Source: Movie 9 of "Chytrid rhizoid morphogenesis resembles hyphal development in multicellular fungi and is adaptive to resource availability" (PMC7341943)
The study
The authors use live confocal microscopy and neuron-tracing software to follow and measure rhizoids, the anucleate, threadlike feeding and attachment structures of the unicellular chytrid Rhizoclosmatium globosum (strain JEL800). They test how rhizoid growth depends on the cell wall, actin and carbon supply.

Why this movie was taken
It is the carbon-starvation condition, to be compared with cells given 10 mM N-acetylglucosamine. Cells are in carbon-free Bold's Basal Medium with ammonium sulfate and vitamins, so only internal zoospore reserves are available. A typical cell has a thallus (the cell body) with rhizoids growing from it. The greyscale signal should be FM 1-43, the plasma membrane dye described in the methods. Single panel: a 3D confocal volume in an outlined box, with xyz axes at lower left. The printed clock runs from 01:00 to 44:30, apparently hours:minutes, about 30 min per frame over 88 frames. No scale bar is visible.

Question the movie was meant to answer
How do the thallus and rhizoids of a chytrid cell develop over time when no external carbon is supplied?

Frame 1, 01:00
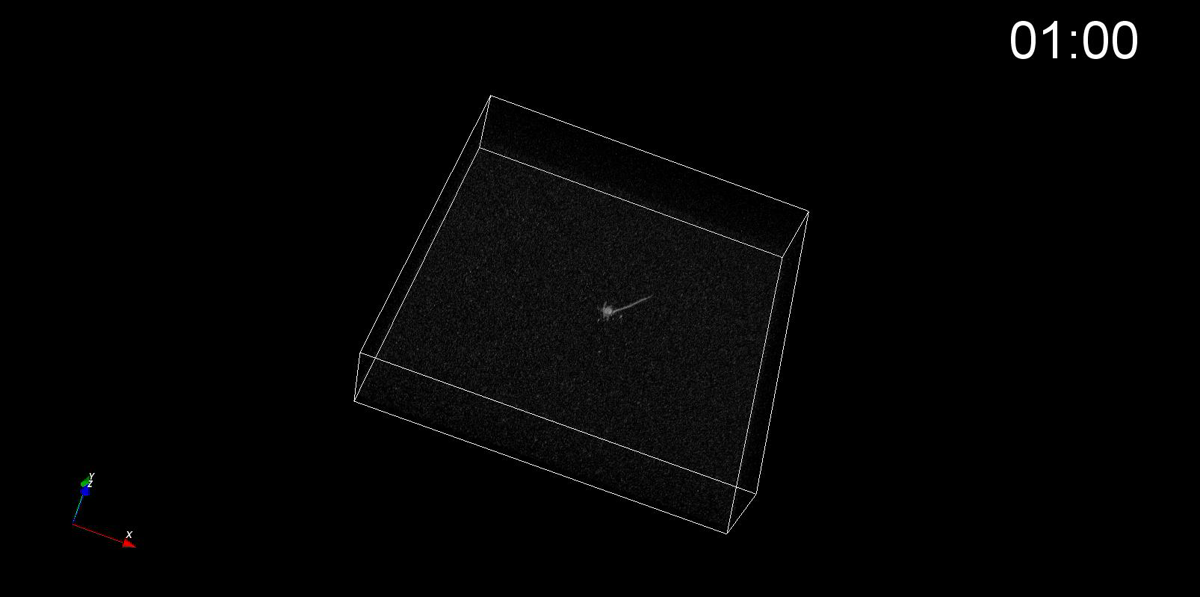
Rhizoclosmatium globosum starts life as a wall-less, swimming zoospore that carries its own lipid and other reserves. After settling, it normally withdraws its flagellum, or sometimes sheds it [PMC8887899], builds a chitin-containing wall and becomes a thallus, the body that holds the nucleus and later makes new zoospores. Anucleate rhizoids grow out from the thallus to anchor it and to secrete enzymes and absorb food. In fungi generally, tip growth of this kind depends on vesicles delivering membrane and wall-building enzymes, with actin helping to direct them. With no external carbon, every new length of membrane and wall must be paid for from the zoospore's reserves, so the experiment asks how this one cell divides a fixed budget between thallus and rhizoids.

At 01:00 the cell is already polarised but has barely developed. FM 1-43, which reports plasma membrane, outlines a small compact body with one thin, nearly straight, unbranched process about four or five body widths long, and a few short projections around the body. The long process could be the flagellum, since withdrawing and degrading it takes about two hours in this species [PMC12659703], or it could be the first rhizoid; extension or branching would favour a rhizoid. The short projections could be rhizoid initials or membrane fragments stuck to the cell.

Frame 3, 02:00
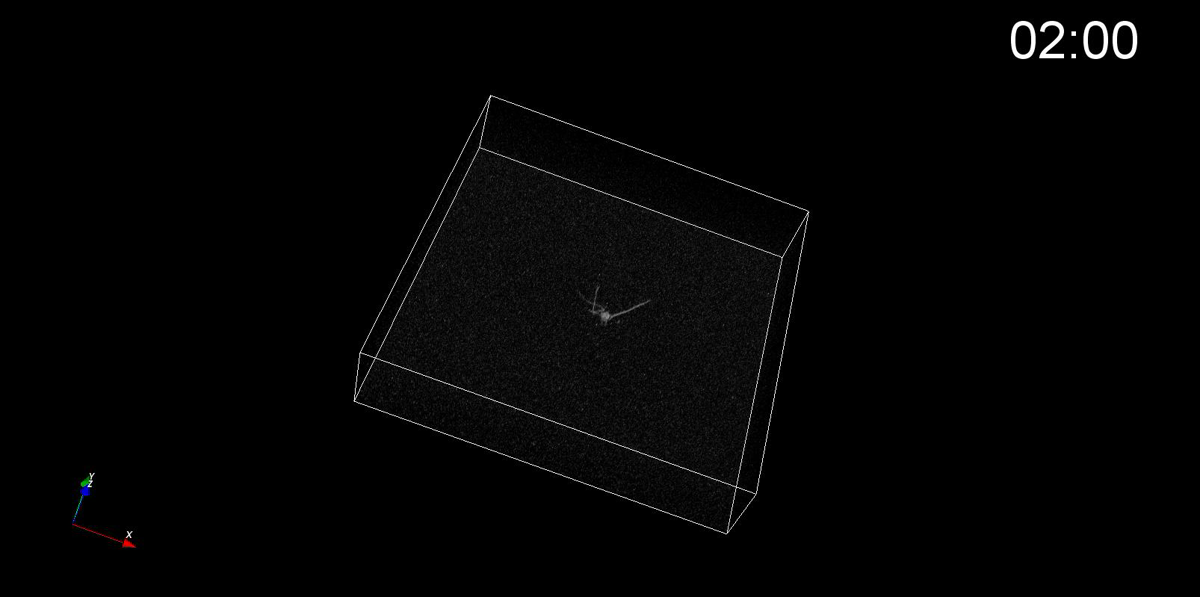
The cell is putting its reserves into new processes rather than a larger body. By 01:30 two thin, membrane-bound processes have emerged from the side of the thallus opposite the long one. By 02:00 they are splayed apart, one nearly straight and one arching outward, and appear to meet close to the body. That could be an early branch from a shared base, or two rhizoids overlapping in projection. Their changed positions suggest they are still flexible and not firmly attached, so not all of the shift need be growth.

If they are rhizoids, new growth sites have formed quickly without external carbon, with stored lipid probably supplying energy and membrane material. The thallus shows no clear enlargement.

The original process has neither lengthened nor branched, as expected of an unretracted flagellum, although a stalled rhizoid would look the same. A flagellum could also explain one of the shifting processes.

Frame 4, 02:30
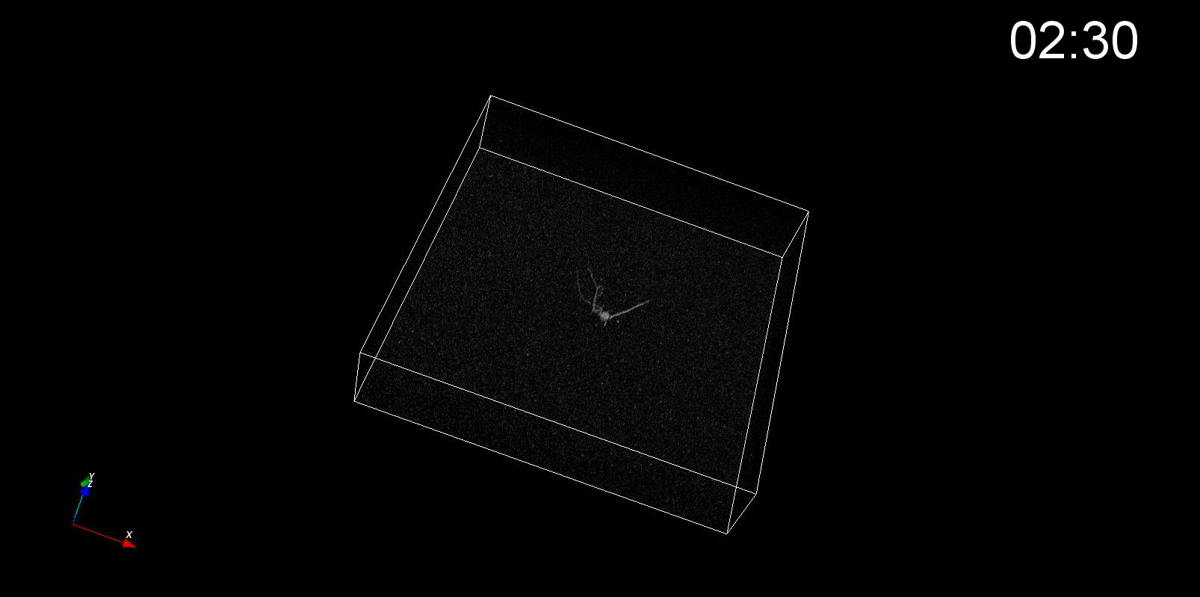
The cell is extending both newer processes at their tips while the thallus stays about the same size. The stretches present at 02:00 have kept their course, and each process continues beyond its former end by roughly two to three body widths, the newest lengths being faintest. This is what apical growth predicts: vesicles probably add membrane and wall material at the tip, while the older wall behind it stiffens and holds its shape.

The straighter process now bends at about its old tip and carries a short side projection there, probably a first branch made when the growth site split or a second one formed beside it. Such growth and branching make these two processes rhizoids, so a flagellum no longer explains either of them. With no external carbon, reserves are still funding exploration.

The original long process again neither lengthens nor branches, so its identity remains open.

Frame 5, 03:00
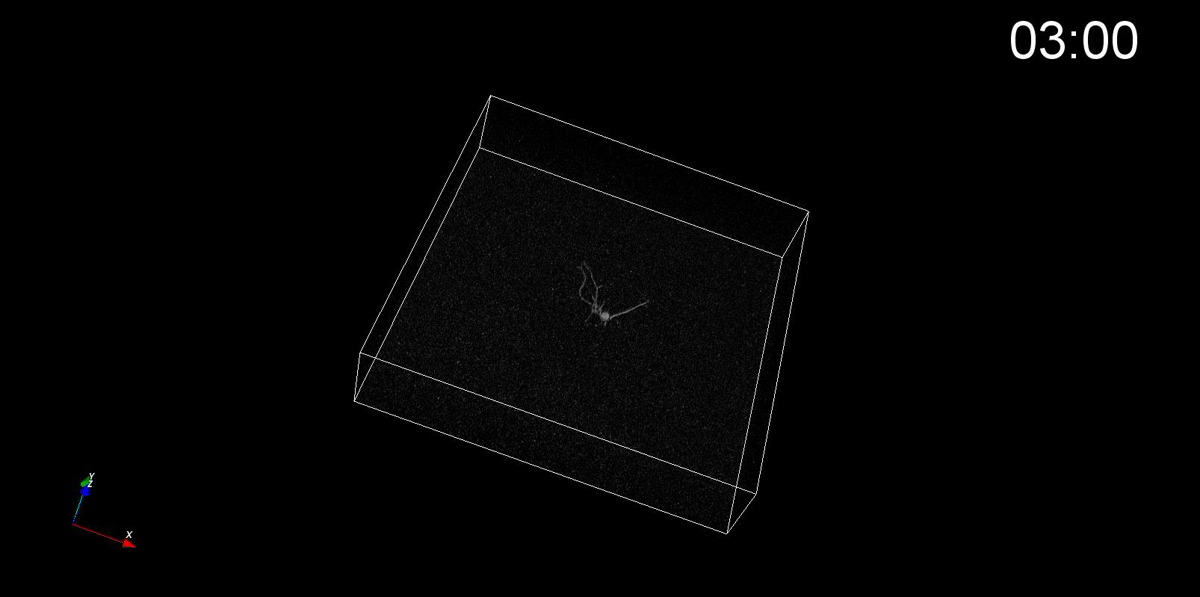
The cell is shifting from extending its two leading rhizoids toward building more branches near their base. Close to the thallus, several short side processes are now clear where one or two indistinct stubs stood at 02:30, and one heads away from the main pair. Each probably marks a new growth site where vesicles deliver membrane and wall-building enzymes, so stored reserves are still supporting branching without external carbon.

The straighter rhizoid gains little reach. The arched one now bends back toward it and ends in a small, possible fork; its longer path could be new growth, but its outer half has also moved sideways. That weakens my 02:30 idea that older lengths were already stiff: this rhizoid is still flexible and probably poorly anchored there. Their tips converge, but projection cannot show contact.

The thallus looks slightly rounder, though stronger staining could explain this. The original long process again stays unchanged, while the network opposite it grows.

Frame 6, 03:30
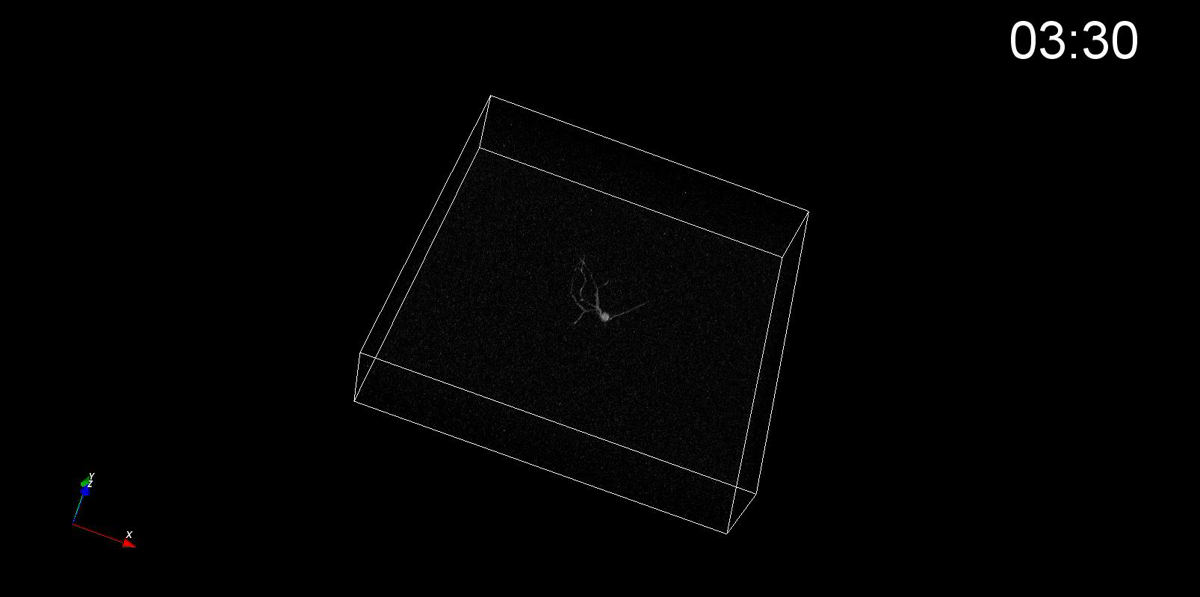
The cell is turning one of its basal growth sites into a new rhizoid arm. From near the thallus, where only short stubs stood at 03:00, a side process now runs out and forks: one arm points away from the network, and the other curves up alongside the arched rhizoid. The side projection on the straighter rhizoid has roughly doubled in length, confirming it as a growing branch. Tip growth is therefore probably active at several places at once, still funded by internal reserves. Other basal stubs are no longer distinct, perhaps because they moved, merged in projection or retracted.

The arched rhizoid largely keeps its course, so it may now be stiffer or better anchored. The straighter rhizoid's outer part has dimmed, and patchy staining or a shift in depth could explain that as readily as membrane loss.

The original process keeps its reach but looks thinner and fainter, unlike the growing rhizoids. That suits an inactive structure, without settling whether it is a flagellum. The thallus is rounder and smoother, with little clear enlargement.

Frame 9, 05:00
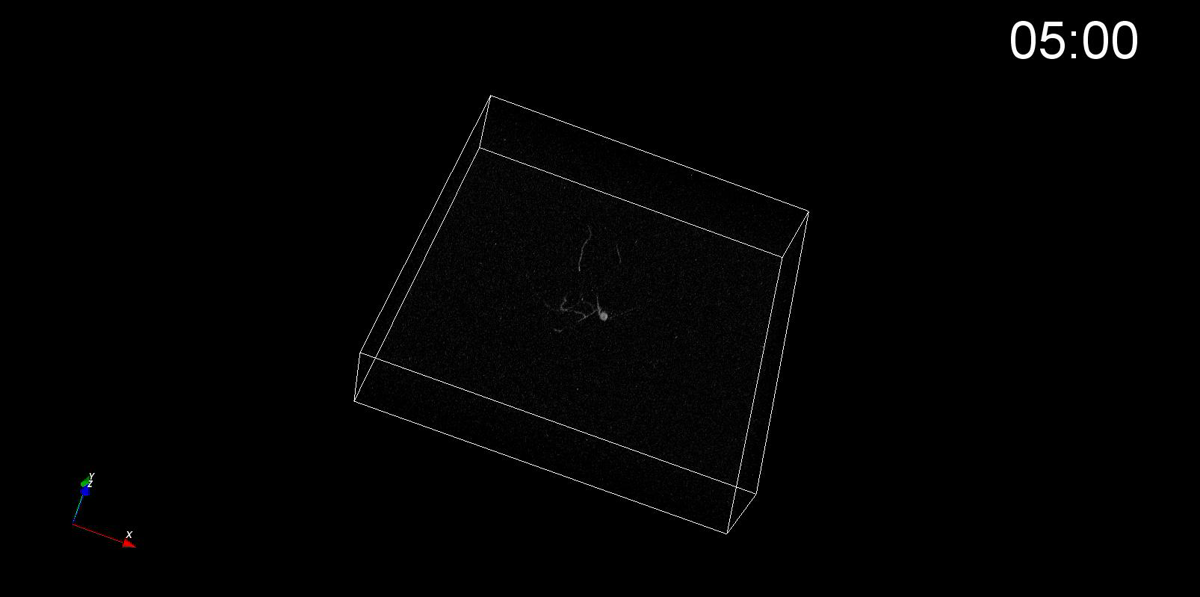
The cell is still spending its reserves on a wider rhizoid network, but the outermost tip has slowed. The longest rhizoid gained about two to three body widths between 03:30 and 04:00 and little since, though its outer part had forked by 04:30. The straighter rhizoid's side branch kept advancing: its isolated stretch at 05:00 begins near its 04:30 tip, so it is probably mostly new growth. Near the base, fine side processes also spread farther from the thallus, which shows no clear enlargement. The cell may be dividing scarce vesicles and wall material among more tips.

At 05:00 the middle lengths of several rhizoids lose signal together, yet the long outer piece holds its 04:30 position. Uneven staining or depth sampling explains this better than simultaneous breakage, although local membrane loss remains possible.

The original process regained signal by 04:30 without lengthening, so its earlier dimming was poor evidence of inactivity.

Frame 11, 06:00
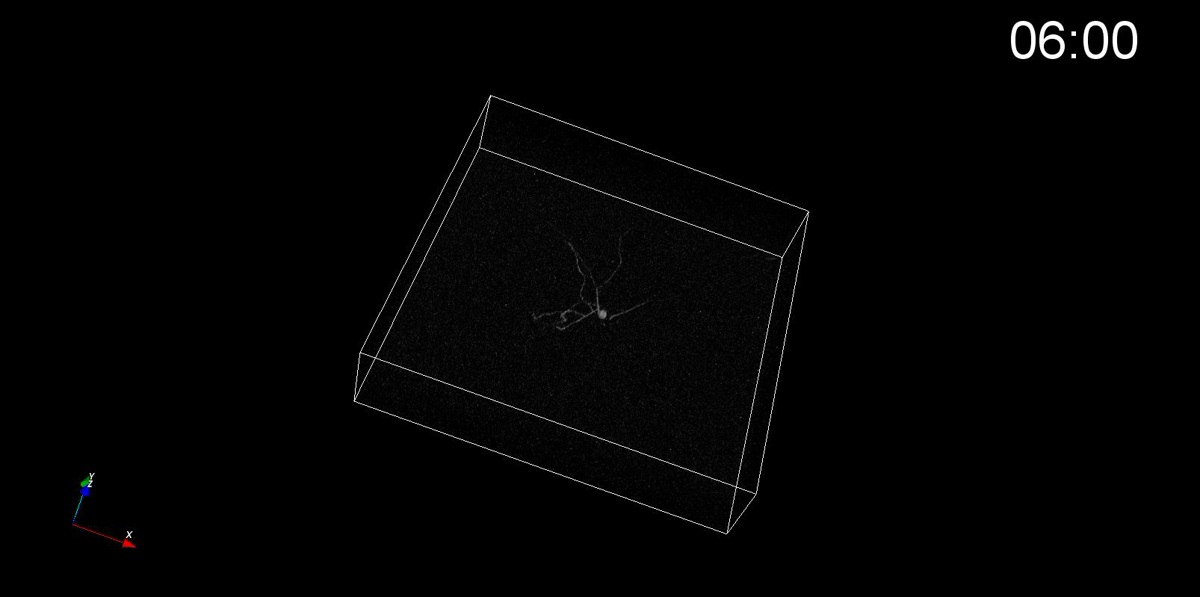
The cell is now sending its farthest growth out from near the base while keeping its older framework. At 05:30 a fine, faint process runs from the basal tangle to about 12 body widths from the thallus, just beyond the roughly ten reached by the older arms. By 06:00 it is gone from there, and another fine length points elsewhere, to about ten body widths. The same flexible rhizoid may have swung round, or its outer part may have left the sampled depth. Either way, stored reserves have already built long basal rhizoids.

The middle lengths that lost signal at 05:00 are continuous with the thallus by 05:30 and remain so, ruling out lasting breakage as the reason for that gap. The straighter rhizoid's side branch gains perhaps one body width. The longest older rhizoid swings sideways without clearly gaining length, so it is probably still loosely anchored. Two strands run together there, so the fork I reported at 04:30 may be two overlapping rhizoids.

A narrow gap now separates the original process from the thallus, and its inner end is bright and blunt, so fading alone does not explain it. The process keeps its place and reach while the thallus shifts slightly away, suggesting that the two are no longer joined and favouring a flagellum stuck to the surface. The thallus stays the same size.

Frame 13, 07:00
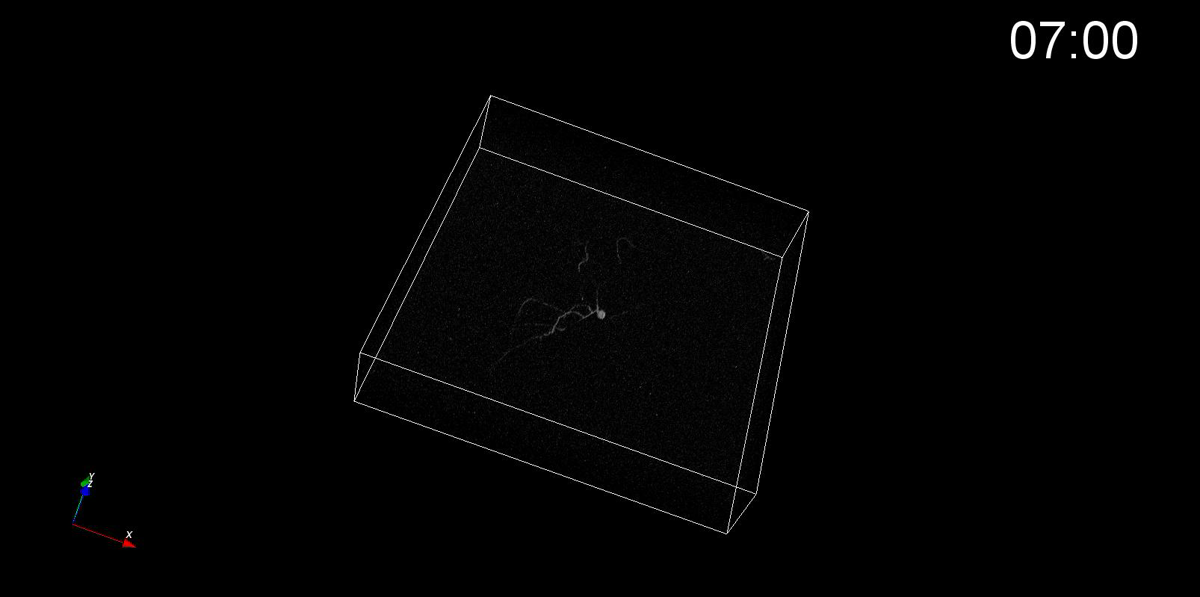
The cell is concentrating its growth in the rhizoids near the base, which increasingly outreach the two older arms. At 06:30 two fine strands extend well past the former tangle, one to about 12 body widths. By 07:00 one reaches roughly 14 body widths from the thallus, two or three beyond the farthest basal process at 05:30, while another arches out and turns back. The fine outer lengths suggest tip growth still funded by reserves. Some reach could come from straightening, since the inner arms also swing and rearrange.

The older arms gain little reach. One curls into a hook at its tip by 06:30 and keeps it, so its growth may have changed direction or the flexible end bent. Their middles lose signal again while outer parts persist, probably from uneven sampling or staining.

The original process looks shorter and fainter at 07:00, but its signal has recovered before. The gap between its inner end and the thallus has widened to roughly half a body width, which fits a detached structure left behind as the thallus shifts, rather than a rhizoid being withdrawn. The thallus stays the same size.

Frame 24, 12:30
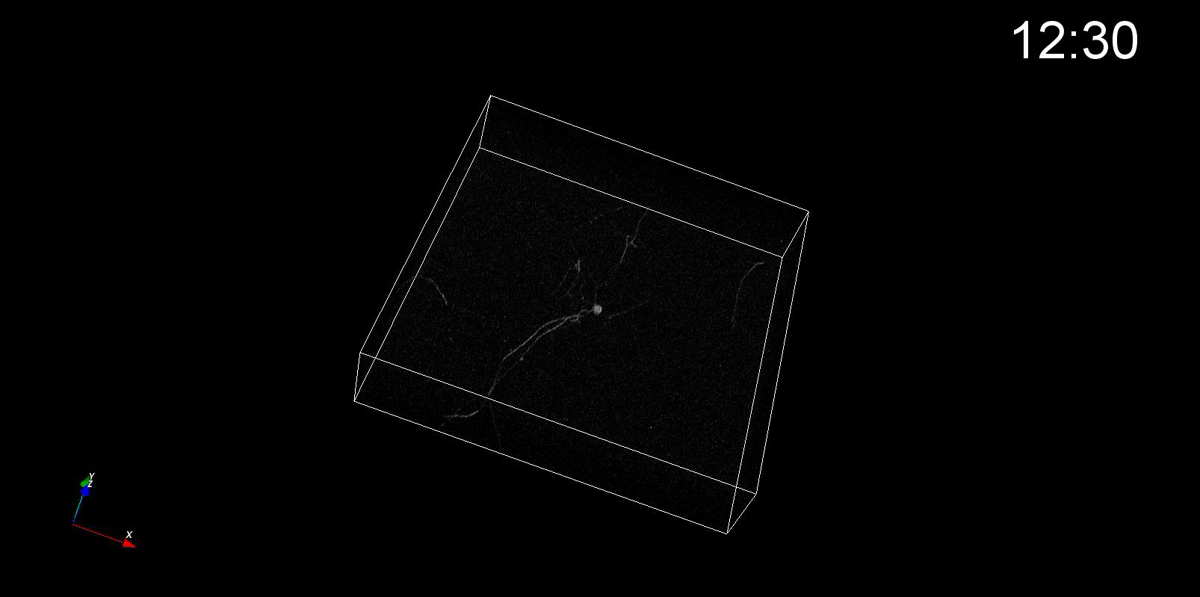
Without external carbon, the cell drives its basal rhizoids to the limits of the imaged volume. Their furthest tip goes from about 14 body widths at 07:00 to just over 20 by 08:00, and the run then forks. By 09:30–10:30 the outer branches end at the volume's boundary, so their later growth cannot be judged. The tangled, arching strands become two long, nearly parallel runs that keep their course from 10:30, so they are probably anchored or stiffer.

The older arms behave differently. One grows a branch past its hook, gaining about four body widths by 07:30. The other, which reached at least 11 body widths at 07:30, folds to about six by 08:00 and stays curled. So abrupt a shortening fits the collapse of a flexible, loosely held rhizoid better than resorption.

The thallus has moved about one body width since 01:00 while the original process keeps its place, so a clear gap of nearly a body width lies between them by 10:30. It was therefore probably a flagellum stuck to the surface and detached, rather than a rhizoid. The thallus shows no clear enlargement.

Other strands appear far from the thallus. One lengthens inward from the volume's edge and probably belongs to a neighbour. Another keeps its inner end fixed from 09:00 while its outer part swings, and a very faint thread points from it toward the basal runs, so it may be this cell's own.

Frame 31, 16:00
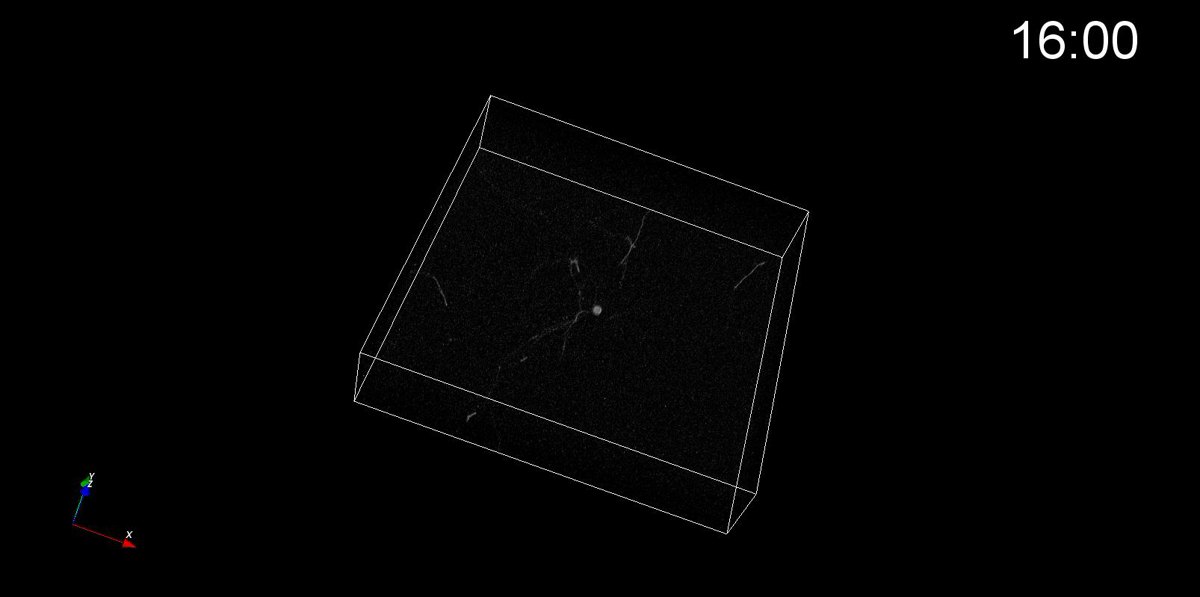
The cell makes small, local additions near the thallus, while its longest rhizoids can no longer be followed to their tips. The two long basal runs keep their course, which suits anchored or stiffened older walls, but their outer branches already end at the volume's boundary and could be growing beyond it. A fine side process near their base becomes distinct by 15:30 and reaches about four body widths by 16:00, probably a late branch funded by remaining reserves.

The short curled arm sends a thin strand outward from its hook. It sweeps into an arch by 15:00 and bends back by 15:30, gaining at most a little length, so much of its change is movement of a flexible, unattached rhizoid. A fine thread now links the basal runs to the outer strand with the fixed inner end, visible from 13:00, which favours that strand being this cell's own although projection leaves some doubt.

The outer network looks reduced at 16:00, but it dimmed by 13:30 and recovered at 15:00, and a presumed neighbour's strand also shortens at 16:00. Uneven sampling or staining therefore explains this better than resorption. A long faint strand, visible by 14:30, runs from the volume's edge toward the curled arm but has no clear link to this cell. The thallus still shows no definite enlargement.

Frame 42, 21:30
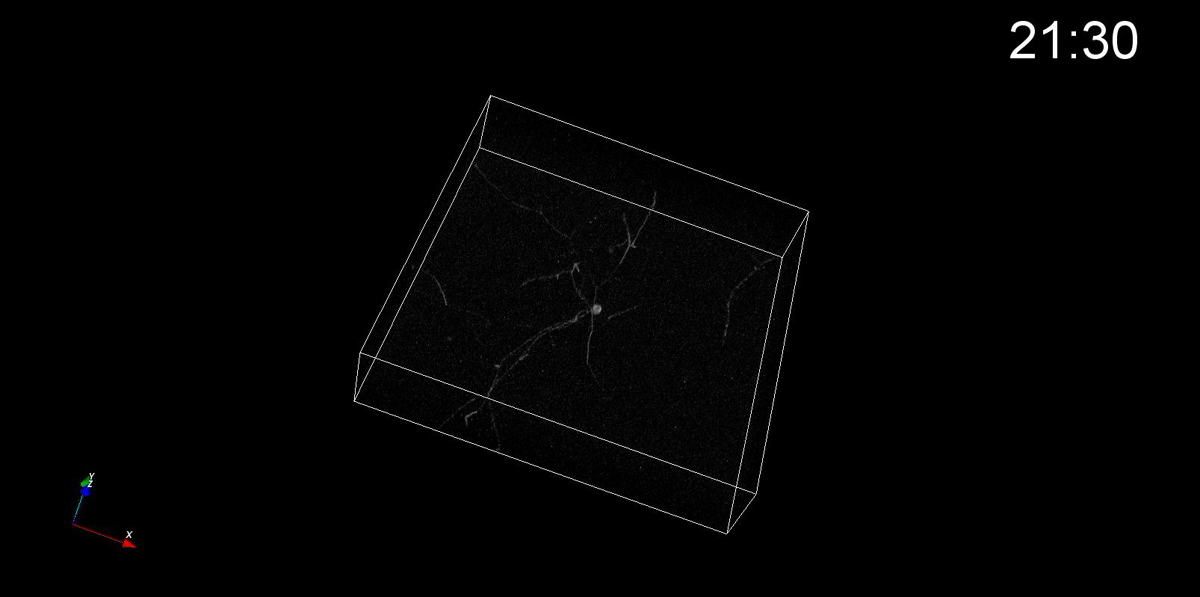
The starved cell makes small additions at a few sites, and much of the visible change is movement. The two basal runs regain their outer signal by 17:00 along the same course, confirming that the reduced network at 16:00 was not resorption; their outer ends lie at the volume's boundary, so further growth there would be hidden. The outer part of the longer older arm gains about three body widths by 18:00, then mainly swings.

Near the thallus, a side process still leaves the basal runs at 19:00, reaching about seven body widths from the thallus. By 19:30 a side rhizoid of the same reach stands in a new position beside the thallus, and it gains little by 21:30. The simplest reading is that the late branch from 16:00 lengthened modestly and then swung round, though a separate process is possible, since a shorter branch remains near the old place. Its end is now angled and faint. The curled arm's strand also points away from its hook in a new direction; movement and a new branch are both possible.

The long faint strand now runs inward past this hook to a fork, whose stem appears to join the longer older arm near the thallus. That favours an outgrowth of this cell, though a neighbour's rhizoid crossing there remains possible. The thallus still has not clearly enlarged, so remaining reserves probably support localised exploration rather than body growth.

